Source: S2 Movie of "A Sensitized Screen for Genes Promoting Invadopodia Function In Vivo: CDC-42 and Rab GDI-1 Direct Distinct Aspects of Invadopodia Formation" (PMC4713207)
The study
The authors study how the anchor cell, a specialised uterine cell of Caenorhabditis elegans larvae, crosses the basement membrane beneath it to contact the vulval cells. They use RNAi, mutants and live imaging to test which genes affect invadopodia, small F-actin-rich, membrane-associated protrusions at the cell's invasive surface.

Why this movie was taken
It is the cdc-42 RNAi condition (cdc-42 encodes a Rho GTPase; RNAi by feeding from the early L1 larval stage), to be compared with a separate wild-type movie. One anchor cell in a living, anaesthetised larva is seen in ventral view, facing its invasive surface, before the basement membrane is breached. Both panels show the same cell. Left: F-actin (mCherry::moeABD expressed in the anchor cell, grey). Right: the same signal overlaid with magenta spots, which mark invadopodia assigned by software using a threshold set from F-actin isosurface renderings. Spinning disk confocal, one frame per minute for 24 min. Scale bar 5 µm.

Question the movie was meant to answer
In an anchor cell with reduced cdc-42, how many invadopodia are present, how often do new ones appear, and how long do they last?

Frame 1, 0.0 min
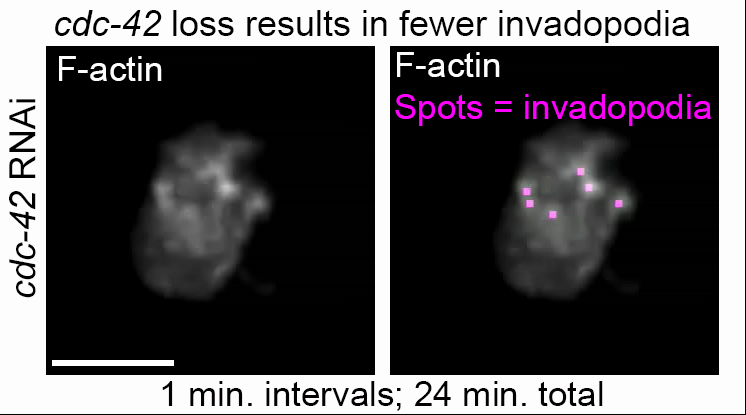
The anchor cell sits over the basement membrane that separates the uterus from the vulval precursor cells, and here we look straight onto its invasive face. In wild type, work on this cell has shown that netrin and integrin signalling polarise this membrane, where invadopodia, short F-actin-rich protrusions, repeatedly assemble, push on the matrix and disassemble within about a minute or so until one breaches it. CDC-42, when GTP-bound, typically drives branched actin assembly through WASP and Arp2/3, so the experiment asks whether lowering it limits how often invadopodia are born, how many coexist, or how long each survives. RNAi by feeding may leave some protein behind.

At the start, the cdc-42-depleted cell still builds F-actin foci: the moeABD probe, which binds filaments, is concentrated in a few patches over a dimmer actin network, and the software scores six invadopodia. All six lie in one band across the cell, several near its margins, while the broad lower half has diffuse F-actin but none scored. Depletion has therefore not abolished focal actin assembly. One frame gives only a count; turnover, and whether this patchiness persists, needs the following minutes and the wild-type comparison.

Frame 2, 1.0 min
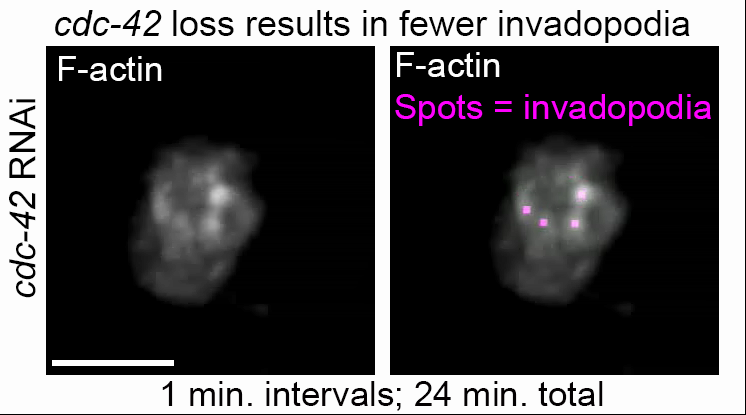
The depleted cell is still turning its invadopodia over: within one minute the scored number falls from six to four, through both loss and new assembly. Allowing for a slight shift of the whole cell, three sites probably persist: the brightest focus, now broader and slightly brighter, and two on the opposite side. The focus at the protruding margin has lost its concentrated F-actin and the edge there is rounder, so its actin has probably been disassembled, while two other sites are no longer scored. One new invadopodium has formed about 1.2 µm from the brightest focus, where moeABD was diffuse before.

Reduced CDC-42 therefore still permits nucleation of a new focus, perhaps through residual protein or another activator of Arp2/3. Loss exceeds birth here, which would fit limited initiation, but one interval cannot separate that from chance, and at one-minute sampling a replaced invadopodium could look like a surviving one. The lower half again forms none.

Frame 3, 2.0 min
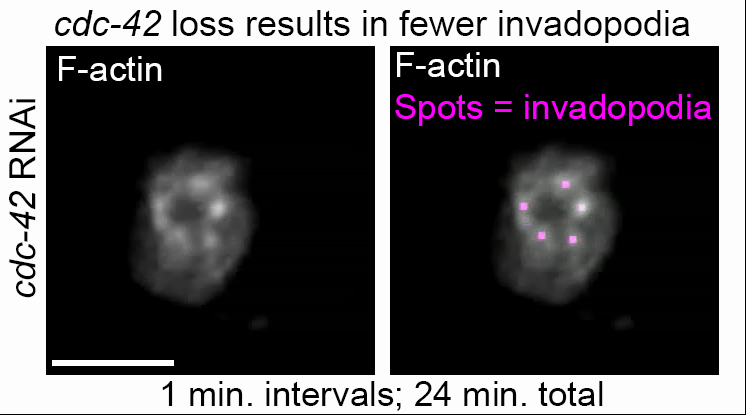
The depleted cell now gains an invadopodium on balance, going from four to five. On the upper side, next to the brightest focus, a faint F-actin patch has condensed enough to be scored. Allowing for the cell's shift, this lies within about 0.3 µm of a focus scored at 0 min and absent at 1 min, so it looks more like renewed assembly at a used site than a birth on fresh membrane. Nucleation thus still fires despite reduced CDC-42, and the earlier excess of loss over birth was not a steady trend.

Three other invadopodia probably persist, because the brightest focus and the two lower ones have shifted together with the surrounding actin. The bright one has now been scored in three successive frames, so assembly there can be sustained, unless it was replaced between samples. On the opposite flank, the scored site has not followed that shift, so a neighbouring focus in the same actin patch may have replaced the old one.

The five foci ring an area with little F-actin that is now more distinct. Local actin disassembly or a slight focus change could explain it; it is not evidence of a breach. The two lower foci sit just past the cell's middle, and the lower third still forms none.

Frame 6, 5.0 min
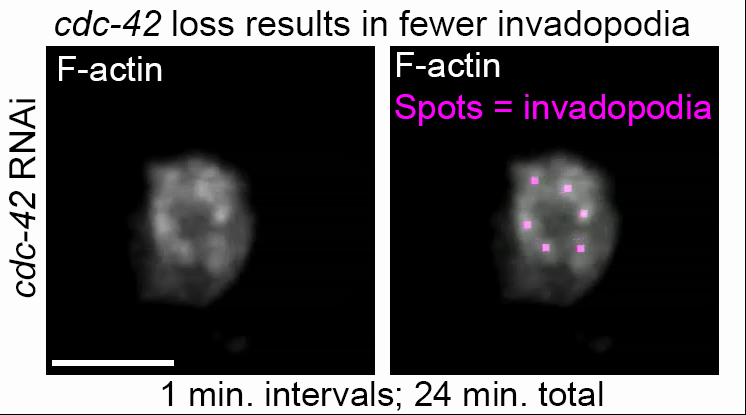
The depleted cell now mainly maintains its invadopodia, adding few: the count holds at five for two further minutes, then reaches six when a focus is scored at the upper margin beyond the existing ring, where diffuse F-actin had condensed. This is the only clear birth in three minutes, fitting infrequent initiation, though the wild-type rate is needed for comparison.

Four sites stay in nearly the same arrangement, and the initially brightest focus has now been scored in all six frames. It dims, brightens and dims again, so filament assembly and disassembly there probably fluctuate. The site may persist for minutes, or short-lived invadopodia may reassemble in the same place between samples. On the opposite flank, the scored site jumps along its actin patch between 3 and 4 min, more like replacement by a neighbour than gradual movement.

The actin-poor centre persists within the ring, and the far lower end remains without invadopodia, so focal assembly is still spatially restricted.

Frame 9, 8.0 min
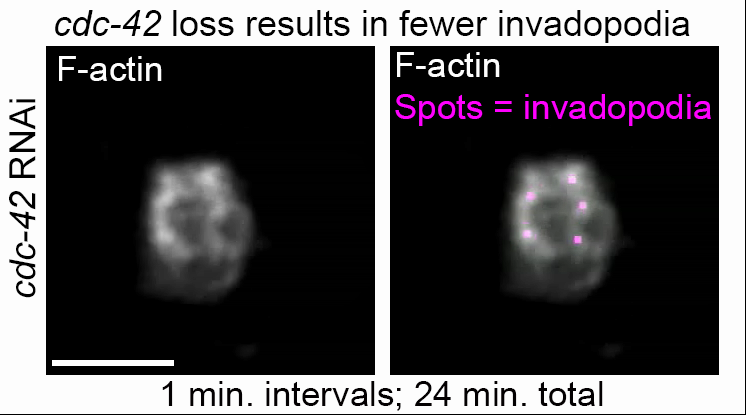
The depleted cell is redistributing its F-actin more than it is adding invadopodia: the count stays at six at 6 min, then settles at five. The focus born at the upper margin is no longer scored at 7 min, giving it an observed life of only about two samples. The lower focus on the same side also drops out.

Along that flank, F-actin condenses into a bright elongated band by 6 min, and from 7 min two foci are scored within it. One is probably newly scored, although a continuous band may also be divided differently by the threshold. At the opposite lower edge, the scored site jumps inward between 7 and 8 min, more like replacement than movement.

The initially brightest focus and its upper neighbour stay scored throughout, so long-lived or repeatedly reused sites coexist with brief ones. By 8 min, actin forms a sharper ring around its poor centre, with another poor patch beside it. Local disassembly or a focus shift could explain both. Low CDC-42 thus still allows replacement, but the number of active sites has not risen.

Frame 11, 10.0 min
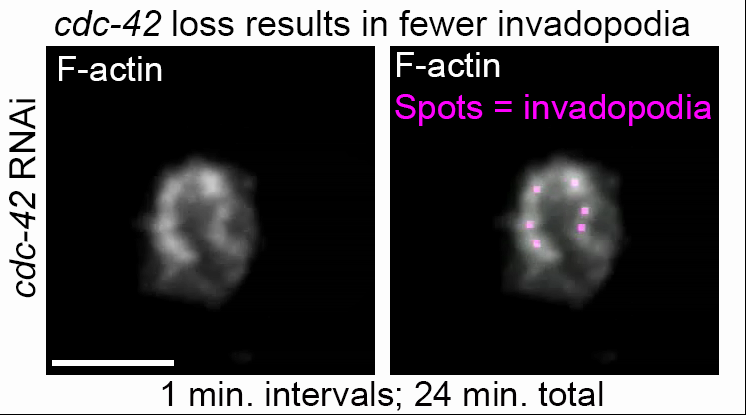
The depleted cell loses invadopodia and then replaces them: the count dips from five to four at 9 min and recovers to six by 10 min, equalling the highest count so far. Most of this turnover is on the flank opposite the long actin band. Two scored sites there give way to one compact focus between their former positions, as the surrounding F-actin dims. A minute later two closely spaced foci are scored around that spot. Local disassembly followed by reassembly would explain this, though one focus may have split or the threshold may have divided it differently.

Along the band, a third focus appears between two sites that roughly hold their places, where F-actin was already dense. The upper focus dims, then brightens again while staying scored, so its filaments probably turn over in place.

Reduced CDC-42 therefore still permits quick recovery, but new foci arise within existing actin-rich zones. The ring has opened at its lower end by 10 min, probably through actin rearrangement; without a basement membrane marker, this cannot be read as a breach.

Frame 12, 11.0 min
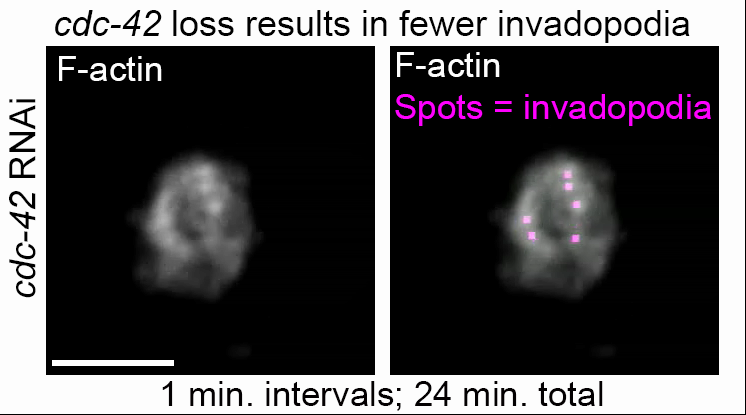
The depleted cell keeps six invadopodia, but the steady count conceals turnover. Allowing for a small shared shift of the cell, three sites clearly persist: the higher of the recent pair opposite the long band, and the two lower sites on the band, including the one first scored at 10 min. The band's uppermost site, which had been scored in several earlier samples, drops out as F-actin there falls by about a third, consistent with disassembly. The lower of the recent pair also drops out.

At the upper side, two close foci now flank the place where one was expected. The upper focus may have split, or one may be new beside the old; the two are equally near its former position. Another focus is newly scored at the ring's lower inner edge, about 0.5 µm from the lost lower site. At that distance replacement and a jump of the same focus are hard to tell apart.

F-actin is also less concentrated: the upper focus and band dim while the ring's centre and lower gap partly fill in. Filaments may be redistributing, though a focus shift could contribute. Reduced CDC-42 thus still permits births to match losses, mostly around existing actin-rich zones; the lower end still forms none.

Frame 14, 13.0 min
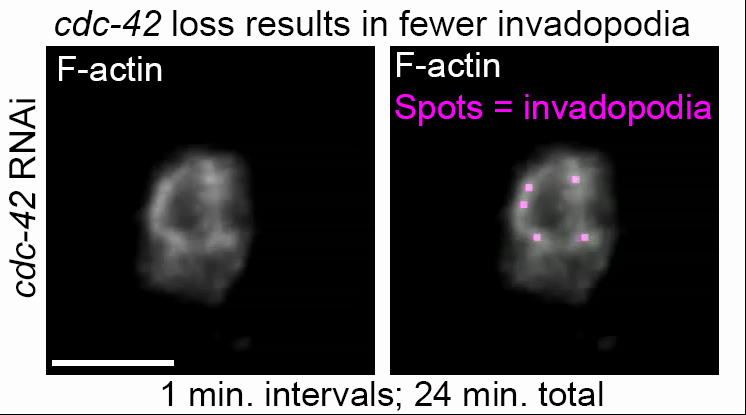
The depleted cell drops from six invadopodia to five at 12 min and holds five at 13 min, again by replacing sites as well as retaining them. Of the two uppermost foci only one is left, closer to the position of the lower one, so I cannot say whether the long-lived upper focus itself survives. Below it, a focus brightens at 12 min and is gone by 13 min, its F-actin having spread back into a diffuse strand. This is probably rapid disassembly after a burst of assembly. The focus born at the ring's lower inner edge at 11 min stays scored, so a new site can last a few samples.

On the long band, scoring shifts to its upper part, where two foci lie by 13 min, while another appears at the ring's lower corner. These jumps fit local reassembly better than movement. F-actin has re-formed across the ring's lower gap, leaving the actin-poor centre more clearly enclosed and arguing that the gap was reversible remodelling. With CDC-42 reduced, new foci again arise on this actin-rich ring, and none form in the lower end.

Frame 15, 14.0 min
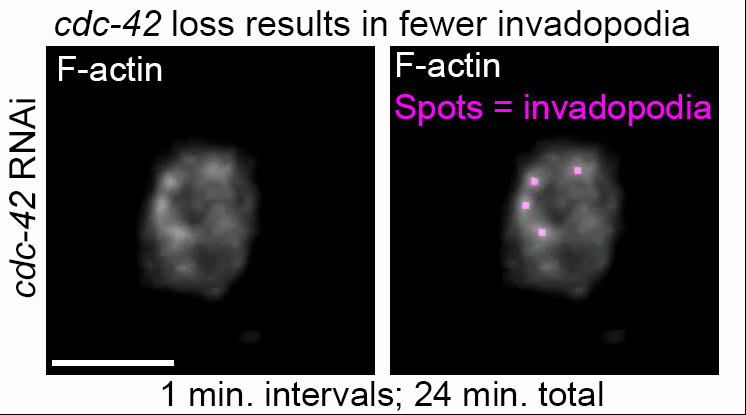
The depleted cell loses an invadopodium without replacing it, so the count falls from five to four, matching its earlier lows at 1 and 9 min. The lost site is the one on the flank opposite the long band, first scored at 11 min, giving it an observed life of three samples. Its F-actin and the strand above it spread into a diffuse haze, consistent with disassembly, although a slight focus change may contribute.

The other four probably persist, because they keep nearly the same arrangement once the cell's shared shift is allowed for. The two band foci now lie farther apart and look more distinct, so actin has probably concentrated locally there while the opposite wall of the ring loosened.

A faint F-actin patch also condenses in the lower half but is not scored, perhaps a weak assembly attempt below threshold. With CDC-42 reduced, disassembly here is not promptly matched by initiation, though one minute cannot establish a rate.

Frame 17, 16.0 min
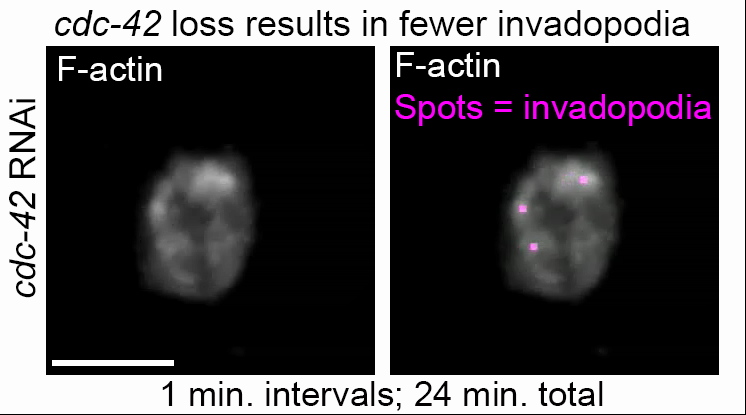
The depleted cell swaps invadopodia between flanks, then falls to three, its lowest count so far. At 15 min the count holds at four, but both band foci drop out as F-actin there smooths, while two sites are newly scored on the opposite flank. Both are gone a minute later, so each was seen in only one sample. A site on the band is scored again at 16 min, near a former one, fitting reassembly there or a focus that briefly fell below threshold. The lower-corner site sits about 0.4 µm farther down at 16 min, in dimmer F-actin, so it may have been replaced.

Meanwhile F-actin gathers into a broad, bright patch at the upper side, yet only one invadopodium is scored in it. Filament accumulation alone evidently need not yield more foci. With CDC-42 reduced, actin is probably still assembled or recruited there but poorly divided into separate protrusions, although the threshold may merge close neighbours. The faint patch in the lower half persists unscored.

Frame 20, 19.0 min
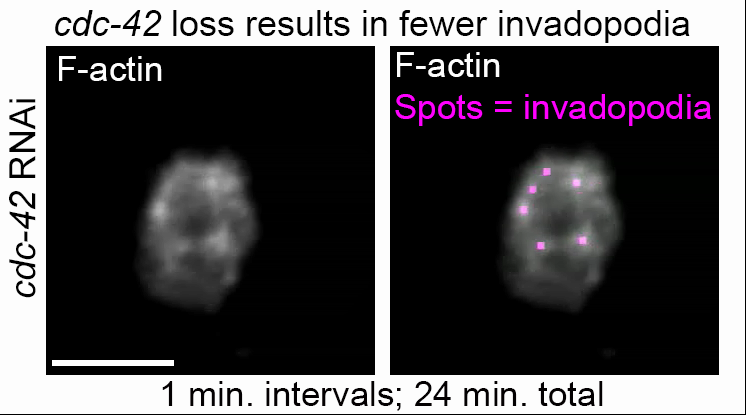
The depleted cell rebuilds its invadopodia from the low of three, reaching five at 17 min and six at 19 min, so initiation is intermittent, not exhausted. At 17 min the broad upper F-actin patch dims and is scored as two foci, one of which is gone a minute later. This weakens my suggestion that actin there was poorly divided: the patch may have been an early stage of reassembly.

A focus also appears opposite the long band and brightens; it is scored in three samples, shifting slightly downward. The main band focus holds its place throughout, and probably persists. Above it, a site born at 18 min gives way to two flanking foci by 19 min, through splitting or rapid replacement. The lower-corner focus jumps about 0.7 µm inward by 19 min, so it was probably replaced.

F-actin rings its poor centre again already at 17 min, as a wide loop reaching into the lower end, and by 19 min the ring is smaller and its lower end dim. Births stay on the upper and middle parts of the ring and none occur in the lower end, even when the loop extends there. With CDC-42 reduced, residual protein or other actin regulators can probably refill the ring within minutes.

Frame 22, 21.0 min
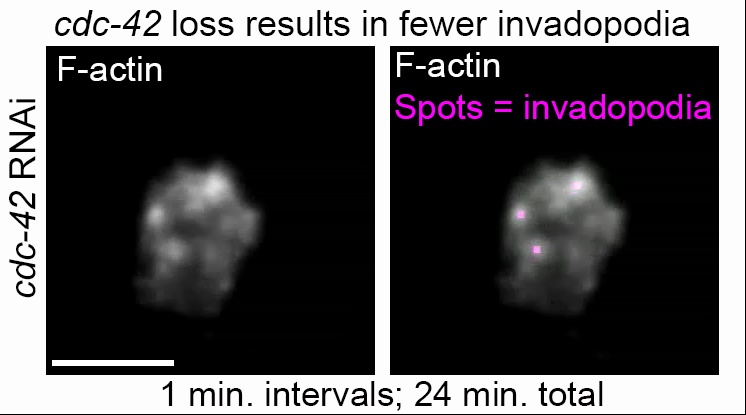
The depleted cell loses half its invadopodia without any clear birth: the count falls from six to four at 20 min and to three at 21 min, matching the low at 16 min. The two foci above the main band focus go first, so each was seen in only one sample as its F-actin smoothed out. The focus opposite the band follows a minute later, its actin spreading into a diffuse patch, consistent with disassembly.

The upper, main band and lower-corner foci hold nearly the same arrangement and probably persist, and F-actin concentrates at the upper one. Filaments may therefore be accumulating at surviving sites while initiation pauses elsewhere, although reassembly between samples remains possible.

The ring breaks up, and the flank opposite the band bulges with F-actin but forms no scored focus. Again, actin accumulation alone does not guarantee an invadopodium. This second drop to three fits intermittent initiation with reduced CDC-42, but only the wild-type comparison can attribute it to the depletion.

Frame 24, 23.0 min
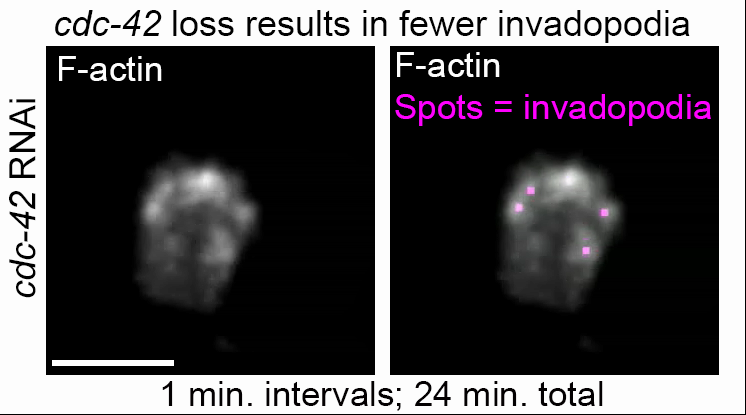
The depleted cell resumes initiation, mainly on the flank opposite the long band. At 22 min the lower-corner focus is lost as its F-actin disperses, but two sites are newly scored opposite it: one in the actin bulge at the margin, one below. The count rises to four, and both new sites are still scored at 23 min. The bulge held F-actin a minute before it was scored, so that accumulation was probably an early stage of assembly, not a failed one.

The main band focus persists, and by 23 min a second is scored just above it, where foci were lost at 20 min, fitting reuse of this zone. The upper focus stays the brightest but is no longer scored at 23 min, leaving four. At 22 min its mark was still detectable over an even brighter signal, so masking does not explain the gap; its F-actin may have spread into the surrounding arch enough to stop counting as a separate focus. Bright F-actin and a scored invadopodium are therefore not the same thing.

F-actin now forms an arch open toward the lower end, which still makes no invadopodia. With CDC-42 reduced, the scored counts have ranged from three to six, with brief sites alongside longer-lived or reused ones. Whether births are fewer or lifetimes altered needs the wild-type movie.

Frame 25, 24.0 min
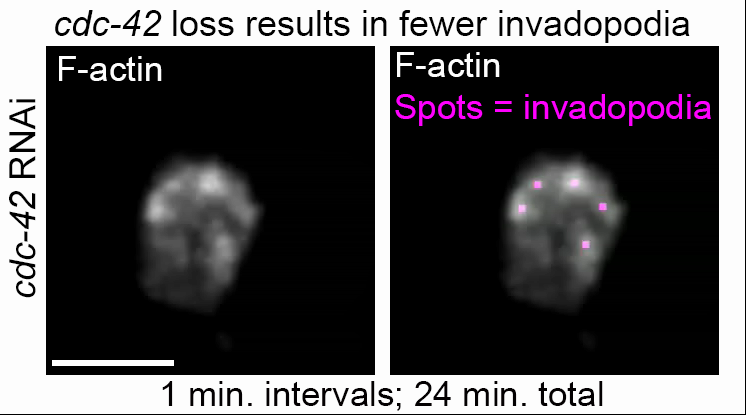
The depleted cell mainly maintains its invadopodia in this last minute: the four sites marked at 23 min all have close counterparts, and the upper focus is scored again after one sample without a mark, giving five. Its F-actin stayed concentrated through the gap, so this is more likely the same site regaining a distinct focus than a birth on fresh membrane.

The main band focus moves only with the cell and gains F-actin, consistent with continued assembly at an established site. On the opposite flank, both marks lie about 0.3 µm from where the cell's shift would put them, through local remodelling or replacement. F-actin there extends down the flank as a streak, yet only its upper part is scored.

The dim lower end still forms none. Over 24 min, with CDC-42 reduced, this cell kept three to six scored invadopodia, born intermittently and mostly in actin-rich zones already in use. That would fit limited initiation, but attributing fewer invadopodia to the depletion rests on the wild-type comparison.

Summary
The anchor cell assembles F-actin into invadopodia against the basement membrane and disassembles them again. In this cell a cue from the vulval cells activates CDC-42, which acts through WSP-1 (N-WASP) on Arp2/3; MIG-2 and CED-10 Rac can partly compensate (PMC7815685). With cdc-42 reduced, this cell still turned invadopodia over for 24 min, carrying three to six at a time. It began with six, fell to four at 1 min and returned to six at 5 min. Births and losses then kept it at four to six until 15 min, mostly within existing actin-rich zones. It fell to three at 16 min, rebuilt to six by 19 min, fell to three again at 21 min and ended with five. From about 2 min F-actin often formed a ring around an actin-poor centre; the ring opened around 10 min, re-closed by 13 min, loosened at 14–16 min, returned as a wide loop at 17 min, broke up by 21 min and was an arch by 23–24 min. Initiation was thus intermittent but not abolished, perhaps through residual CDC-42 or Rac. No breach can be judged without a membrane marker.

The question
Answered for this cell. It held three to six scored invadopodia, mean 4.8 (six at 0, 5, 6, 10, 11 and 19 min; three at 16 and 21 min). In the paper's wild-type movie the count is 5–17, mean about 9; that cell is larger, but per unit of cell area the depleted cell still has about a third fewer. Linking sites between frames gives roughly 1–1.5 new sites per minute here against 3–4 in wild type. Sites here did not last less long: about 3 samples on average against 2–2.5, and under a third were seen only once against over half in wild type. The shortfall therefore reflects rarer births, not faster loss. Some sites lasted one sample (two at 15 min); the brightest early focus was scored from 0 to 8 min and the main band focus from 16 to 24 min, though either may have been rebuilt between samples. One-minute sampling makes rates minimal and lifetimes approximate, and one cell per condition cannot establish a general effect.

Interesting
1. Invadopodia repeatedly formed on a ring or arch of F-actin around an actin-poor centre (5, 13, 19 and 24 min). An organelle pressed near the membrane, or a local inhibitor of assembly, might exclude actin there. The wild-type cell also shows an actin-poor patch for a few minutes, so it need not be caused by the depletion. Imaging membrane and organelle markers with moeABD in depth would test this.

2. The lower third or so of the cell contained F-actin but never a scored invadopodium, even when the actin loop reached it at 17 min. The wild-type cell forms them close to its margins all round. CDC-42 may be needed to spread initiation over the whole face, or netrin or integrin signalling may be weaker there, or that region may lie off the invasive plane. I am confident of the absence, not the reason. Imaging UNC-40, integrin and laminin alongside F-actin in more cells would distinguish these.

3. Foci recurred near former sites: the upper site scored at 0 min was scored again at 2 min within about 0.3 µm, the bright upper focus lost its mark for one sample at 23 min and regained it, and F-actin bulged at the margin at 21 min before a focus was scored at 22 min. Retained membrane or nucleators may prime reuse; confidence is moderate. Faster imaging with an Arp2/3 or WASP marker, compared with randomised site positions, would test it.

